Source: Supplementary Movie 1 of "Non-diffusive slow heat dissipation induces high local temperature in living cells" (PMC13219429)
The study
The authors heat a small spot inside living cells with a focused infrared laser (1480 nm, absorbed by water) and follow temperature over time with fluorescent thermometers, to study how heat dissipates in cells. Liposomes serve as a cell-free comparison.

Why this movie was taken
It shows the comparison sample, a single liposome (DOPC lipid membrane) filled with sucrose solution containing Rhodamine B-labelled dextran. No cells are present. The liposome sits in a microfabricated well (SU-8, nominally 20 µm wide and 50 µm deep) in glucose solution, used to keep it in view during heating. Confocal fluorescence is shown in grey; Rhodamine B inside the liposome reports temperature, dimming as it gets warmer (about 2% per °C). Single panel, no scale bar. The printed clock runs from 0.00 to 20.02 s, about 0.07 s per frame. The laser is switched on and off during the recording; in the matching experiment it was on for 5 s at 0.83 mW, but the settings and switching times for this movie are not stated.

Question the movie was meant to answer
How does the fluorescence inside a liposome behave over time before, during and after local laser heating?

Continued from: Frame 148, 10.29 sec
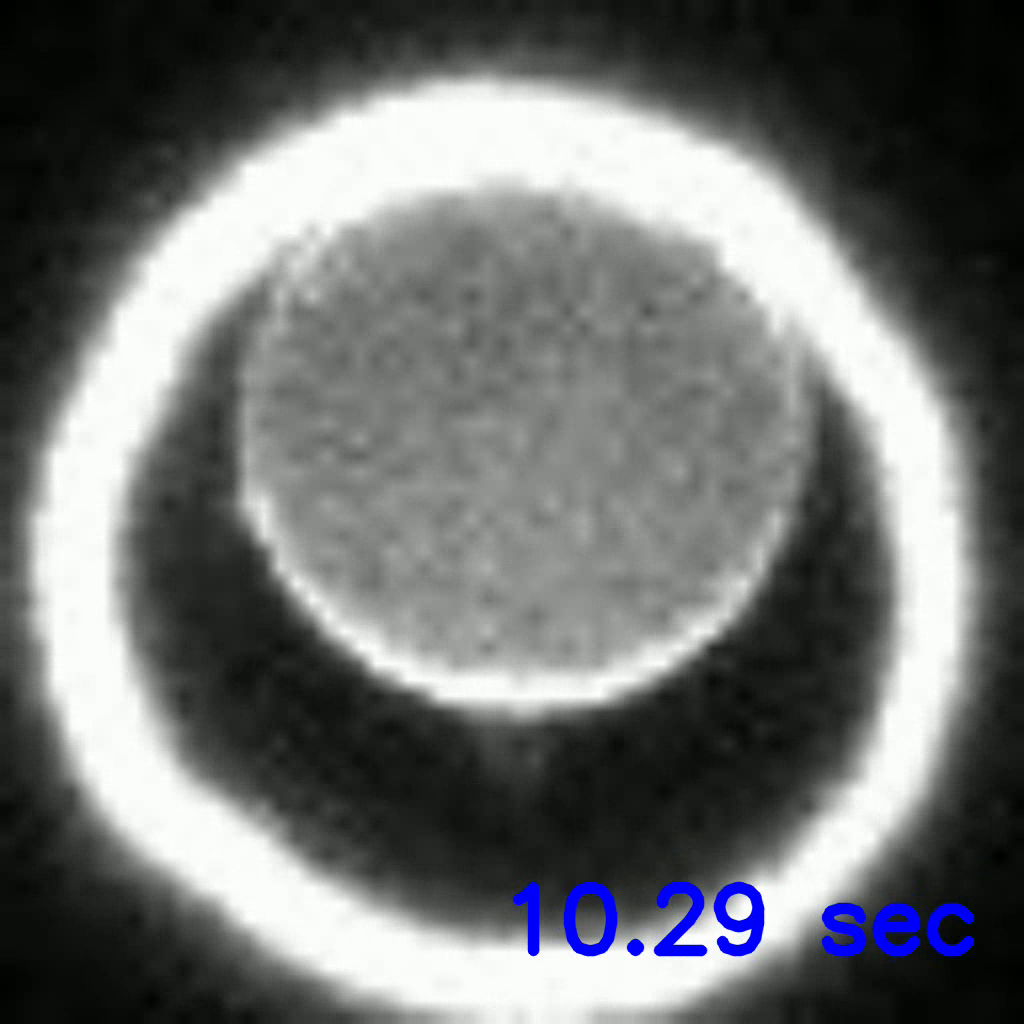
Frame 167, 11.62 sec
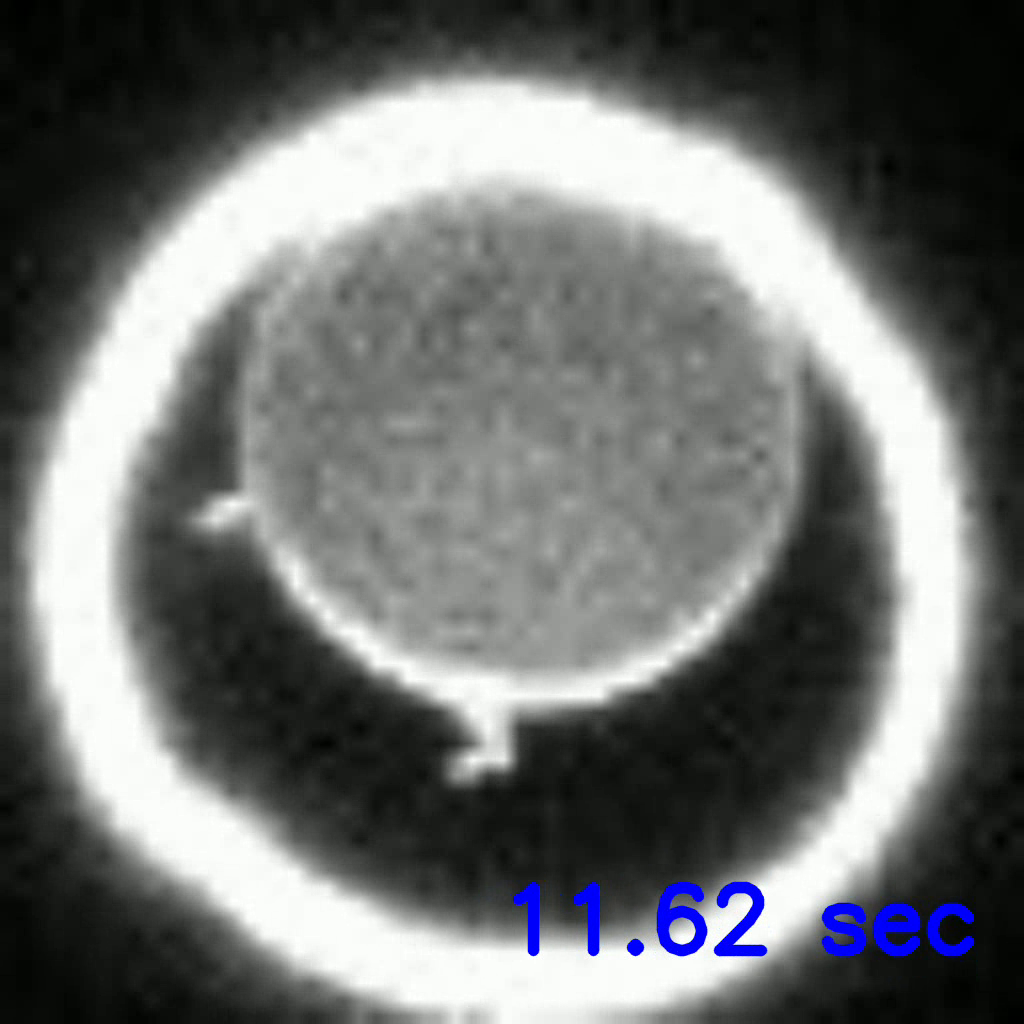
The main lipid tubule swings back into the optical slice still joined to the bilayer, while the lumen shows no new temperature change. Rhodamine B stays flat from 10.29 to 11.62 s, slightly above its brightness before heating, and no darker flank returns, so cooling after the switch-off at 9.45 s is complete.

A short stalk sharpens at 10.71 s where there was only a blur, bends sideways by 10.92 s, reaches about 2 µm into the glucose at 11.20 s and forms an L at 11.62 s. Its limbs add up to roughly 3 µm, the main tubule's earlier length, so this is probably the same tube, and the detachment I kept open now looks unlikely. Keeping its length and floppiness suggests that about 5 s at a few degrees above baseline left it neither absorbed nor tensed.

The flank protrusion also returns, from a faint haze at 10.71 s to a spike just over 1 µm long at 11.62 s, at about the same place on the rim. Both tethers sharpening together could reflect a slight tilt or focus shift of the liposome, though independent thermal swinging would also suffice.

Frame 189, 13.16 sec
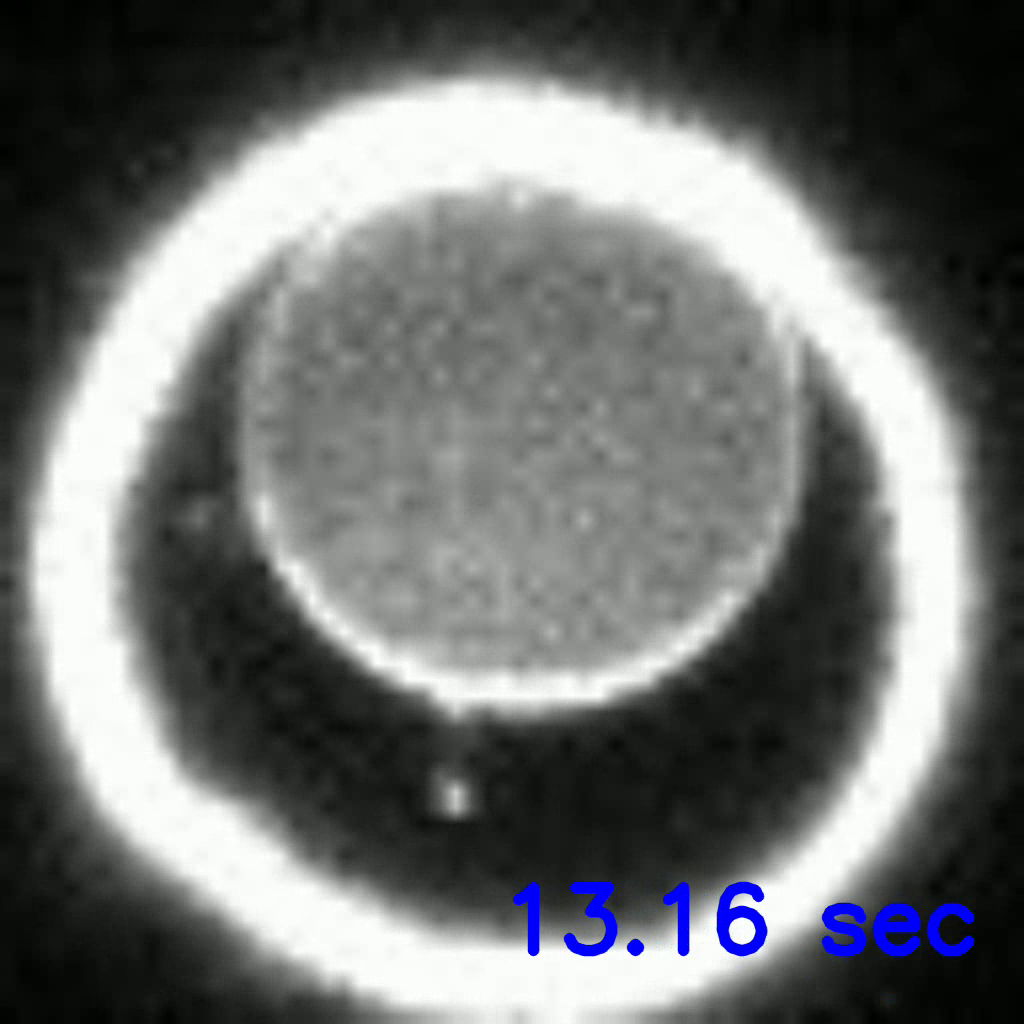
The lumen shows no new heating: Rhodamine B varies only within noise from 11.62 to 13.16 s, as expected after cooling that finished within a few frames of the switch-off.

The slack tethers stay floppy and then leave focus together. The main tubule unfolds from its L and is nearly straight by 11.90 s, close to 3 µm long, which strengthens the case that it is the original tube, still attached. It kinks near its tip at 12.67 s and blurs at 12.88 s. By 13.16 s only a bright spot remains over 2 µm from the rim, joined by a faint stalk, probably where the tube crosses the optical slice.

The flank protrusion thickens at 12.11 s, then shows a spot about 1.5 µm out on a faint stalk, so it too is probably a tether. It is nearly gone by 13.16 s.

Meanwhile the two feet creep toward each other, each by roughly 0.7 µm along the rim. Opposite movements cannot come from the liposome turning as one body, so the feet are probably sliding independently through the fluid DOPC bilayer, at a pace ordinary lateral diffusion could supply. That makes a shared tilt a weaker explanation for both tethers sharpening and fading together.

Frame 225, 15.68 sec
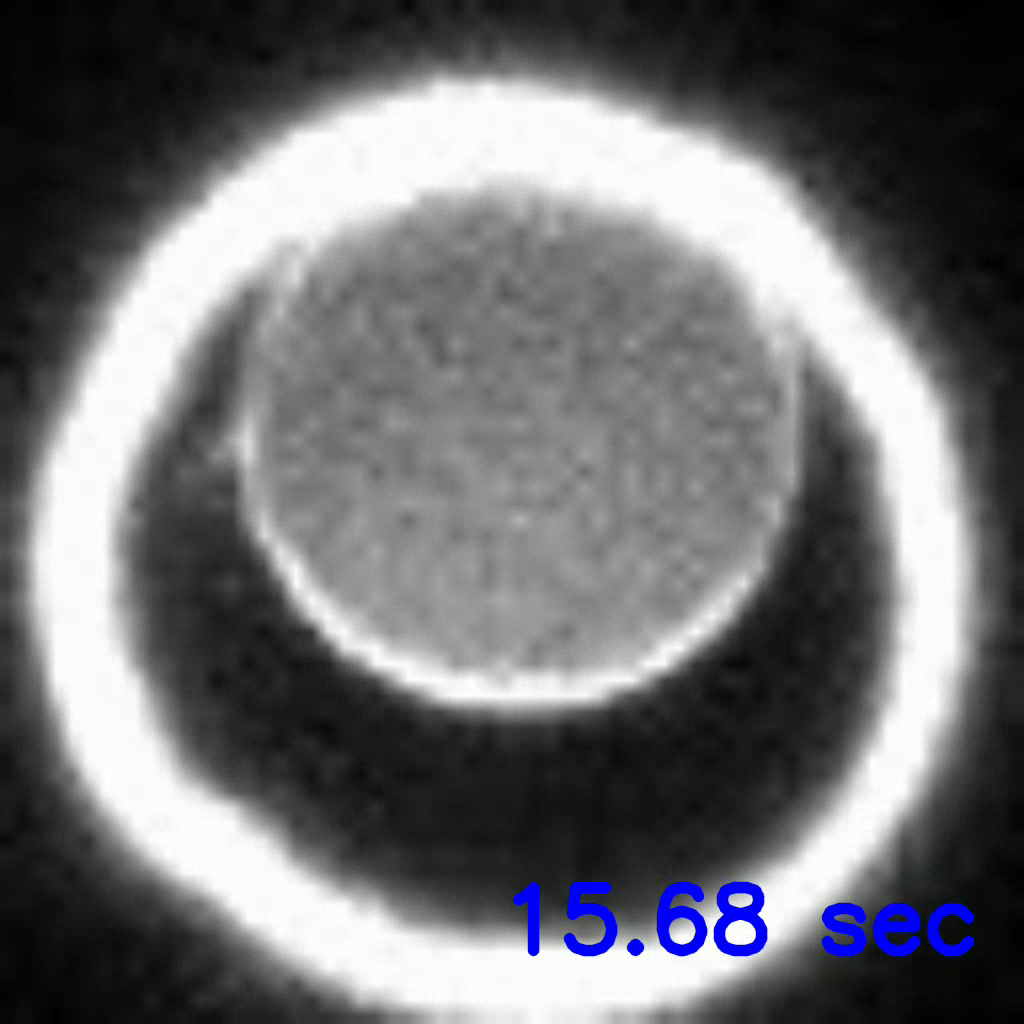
The lumen stays at a steady temperature: Rhodamine B varies only within noise from 13.16 to 15.68 s, with no darker flank and no fall. Heat from the laser was conducted away seconds ago, so a flat signal is expected, and it also shows no obvious photobleaching or dye leak.

The main lipid tubule leaves the optical slice again. Its outer spot dims by 13.58 s and, at 14.00 s, hangs faintly without a visible stalk; at 14.42 s only a slight bump marks its foot, and by 14.84 s the rim is smooth. The tube has returned from such absences at its full length, so thermal tilting out of focus is likelier than absorption or detachment. This absence comes with the laser off, so heating is not needed to explain the earlier one.

The flank tether remains in view on and off, as a spike at 14.42 to 14.63 s, a bright spot on the rim near 15 s and a short spike again by 15.68 s. Its foot wanders a total of about 1.5 to 2 µm toward the wall contact, some of it in small, traceable steps after 14.6 s. This fits a foot sliding in fluid DOPC, and because the two tethers no longer come and go together, independent motion is favoured over a tilt of the whole liposome.

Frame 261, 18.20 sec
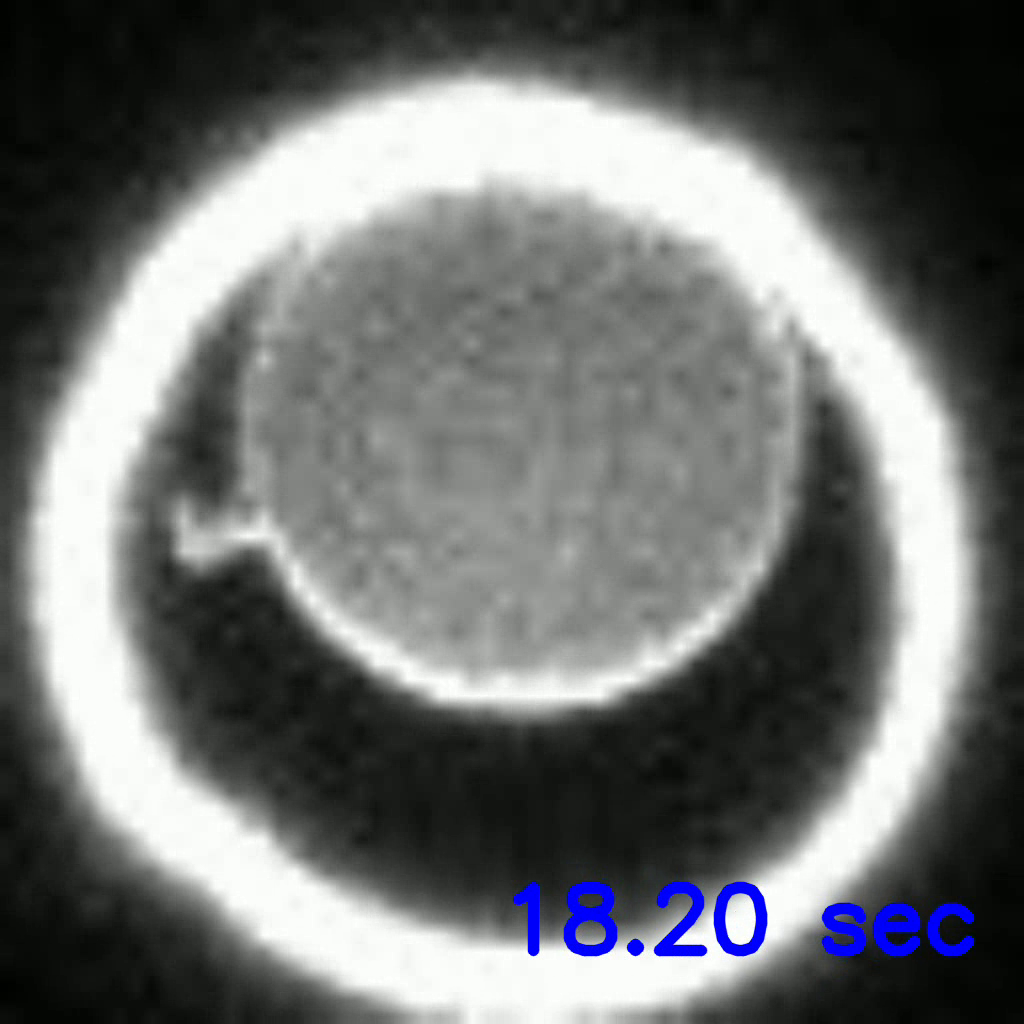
The lumen stays at a steady temperature as far as Rhodamine B can show, while a slack lipid tether on the flank swings out of focus and back at greater apparent length. Lumen brightness varies only within noise from 15.68 to 18.20 s, with no dark spot, so there is no sign of renewed heating, and the bilayer keeps its dye.

The flank spike gains an outer spot about 1 µm from the rim at 15.96 s, still there at 16.10 s, then both vanish by 16.52 s. A bump emerges by 17.71 s about 2 µm farther from the wall contact. A stalk reaches into the glucose from 17.85 s, and by 18.20 s it extends over 2 µm, with a bent or forked tip. This could be the flank tether, whose foot may slide through fluid DOPC, or the main tubule, since stalk plus tip add up to roughly its 3 µm. The unseen interval leaves its identity open, but known tubes re-entering focus are likelier than new growth.

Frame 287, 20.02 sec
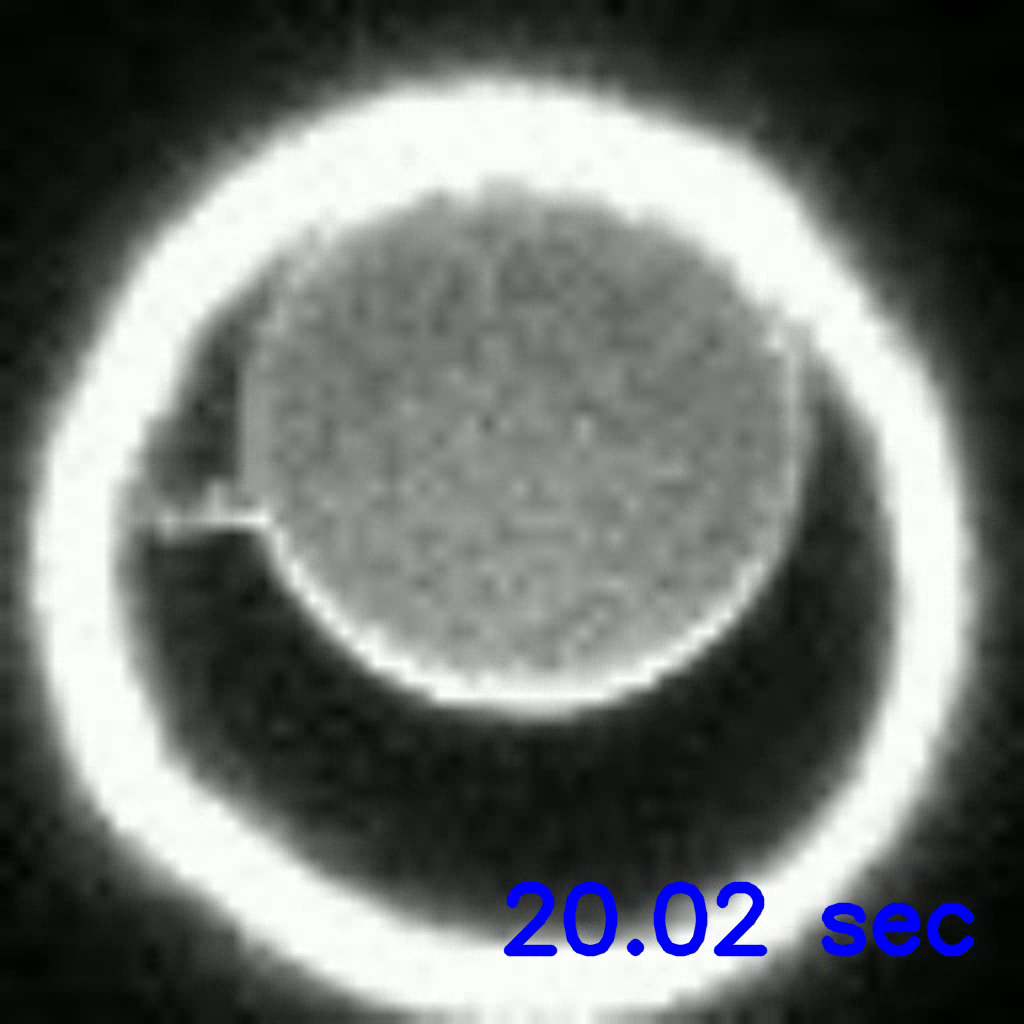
The lumen ends the recording at a steady temperature: Rhodamine B varies only within noise from 18.20 to 20.02 s, with no dark spot. It is about 1.5% brighter than before heating, a slow rise that was already under way before the laser came on, so it is more likely a drift in focus or detection than cooling. More than 10 s of signal without renewed dimming, after a recovery completed within a few frames, fits simple solution that conducts heat away quickly and shows no lasting loss of dye. The bilayer remains round.

The slack lipid on the flank keeps refolding about a nearly fixed foot. It forms a loop or fork at 18.48 s, a single slanted stalk at 18.83 s, loses its base from focus at 19.39 s, bunches up at 19.74 s and extends about 3 µm toward the well wall by 20.02 s. At 19.11 s a side arm of about 1.5 µm accompanies a stalk already near 3 µm, so my suggestion that stalk and tip simply add up to the main tubule no longer holds. Two tethers overlapping, or a branched or longer folded tube, are likelier.

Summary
A single DOPC bilayer encloses sucrose solution and Rhodamine B-dextran, making a membrane-bound compartment without cytoplasm. Infrared light warms the water, the warmed dye emits less, and conduction carries heat through lumen, membrane and glucose. From 0.00 to 4.41 s the lumen stays at its starting brightness. Between 4.41 and 4.48 s it dims by 6 to 7% in one frame, then settles about 7.5% down, roughly 4 °C warmer on average. The dimming is uneven: about 11 to 12% at one flank and 5 to 6% on the far side, so the heat source lies at or near that flank. The plateau holds until 9.38 s, most of it is gone at 9.45 s, and recovery is complete by 9.59 s. The liposome keeps its round outline and dye. Throughout, slack lipid tethers bend, swing through focus and return, and the main tubule keeps a length near 3 µm when well seen.

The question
The movie answers this clearly. Lumen fluorescence is steady before heating, drops in one step at 4.48 s, stays on a plateau for just under 5 s, and returns in one step at 9.45 s. More than four-fifths of each change falls within one 0.07 s frame and most of the rest within 0.15 to 0.3 s. Heating and cooling therefore follow the laser almost immediately, as conduction through simple solution predicts. The plateau shows heat input balanced by loss, and recovery argues against bleaching or dye loss. The laser times are read from the dye, not shown, and the temperatures assume displayed brightness is proportional to fluorescence and 2% per °C. A rise of about 1.5% over the whole movie began before heating, so it is probably focus or detector drift. In the paper's movie of a COS7 cell heated for 5 s, the lifetime signal also steps quickly but then takes about a second to finish rising, and falls with a longer tail. That contrast could come from the cell's heat handling or from the thermometer's own response.

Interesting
First, the liposome's edge farthest from the heat moves outward by 0.15 to 0.3 µm during heating and settles back within about a second of switch-off, while the well stays put. Micrometre-sized DOPC vesicles move toward the cold at room temperature (PMC5512737), but thermal expansion of a slack bilayer or a change of optical level could contribute; moderate confidence. Moving the laser to the other side, with fast volumetric imaging, would distinguish these.

Second, tethers fold sharply and unfold within tenths of a second before, during and after heating (1.40 to 2.17 s, 4.48 to 4.76 s, 11.62 to 11.90 s). Excess membrane under low tension is likely, and a few degrees of warming did not remove it. Osmotic inflation or micropipette aspiration should pull the tethers in.

Third, tether feet creep 1 to 2 µm along the rim over seconds, and between 11.6 and 13.2 s two feet move toward each other, so the liposome is not simply turning. Sliding through fluid DOPC is the likeliest cause; moderate confidence. A gel-phase lipid should stop it.

Fourth, the rim and tethers are brighter than expected for dye confined to the lumen. Free Rhodamine B may partition into the lipid, where it could report temperature differently. Dialysed dextran and a separate lipid dye would test this.

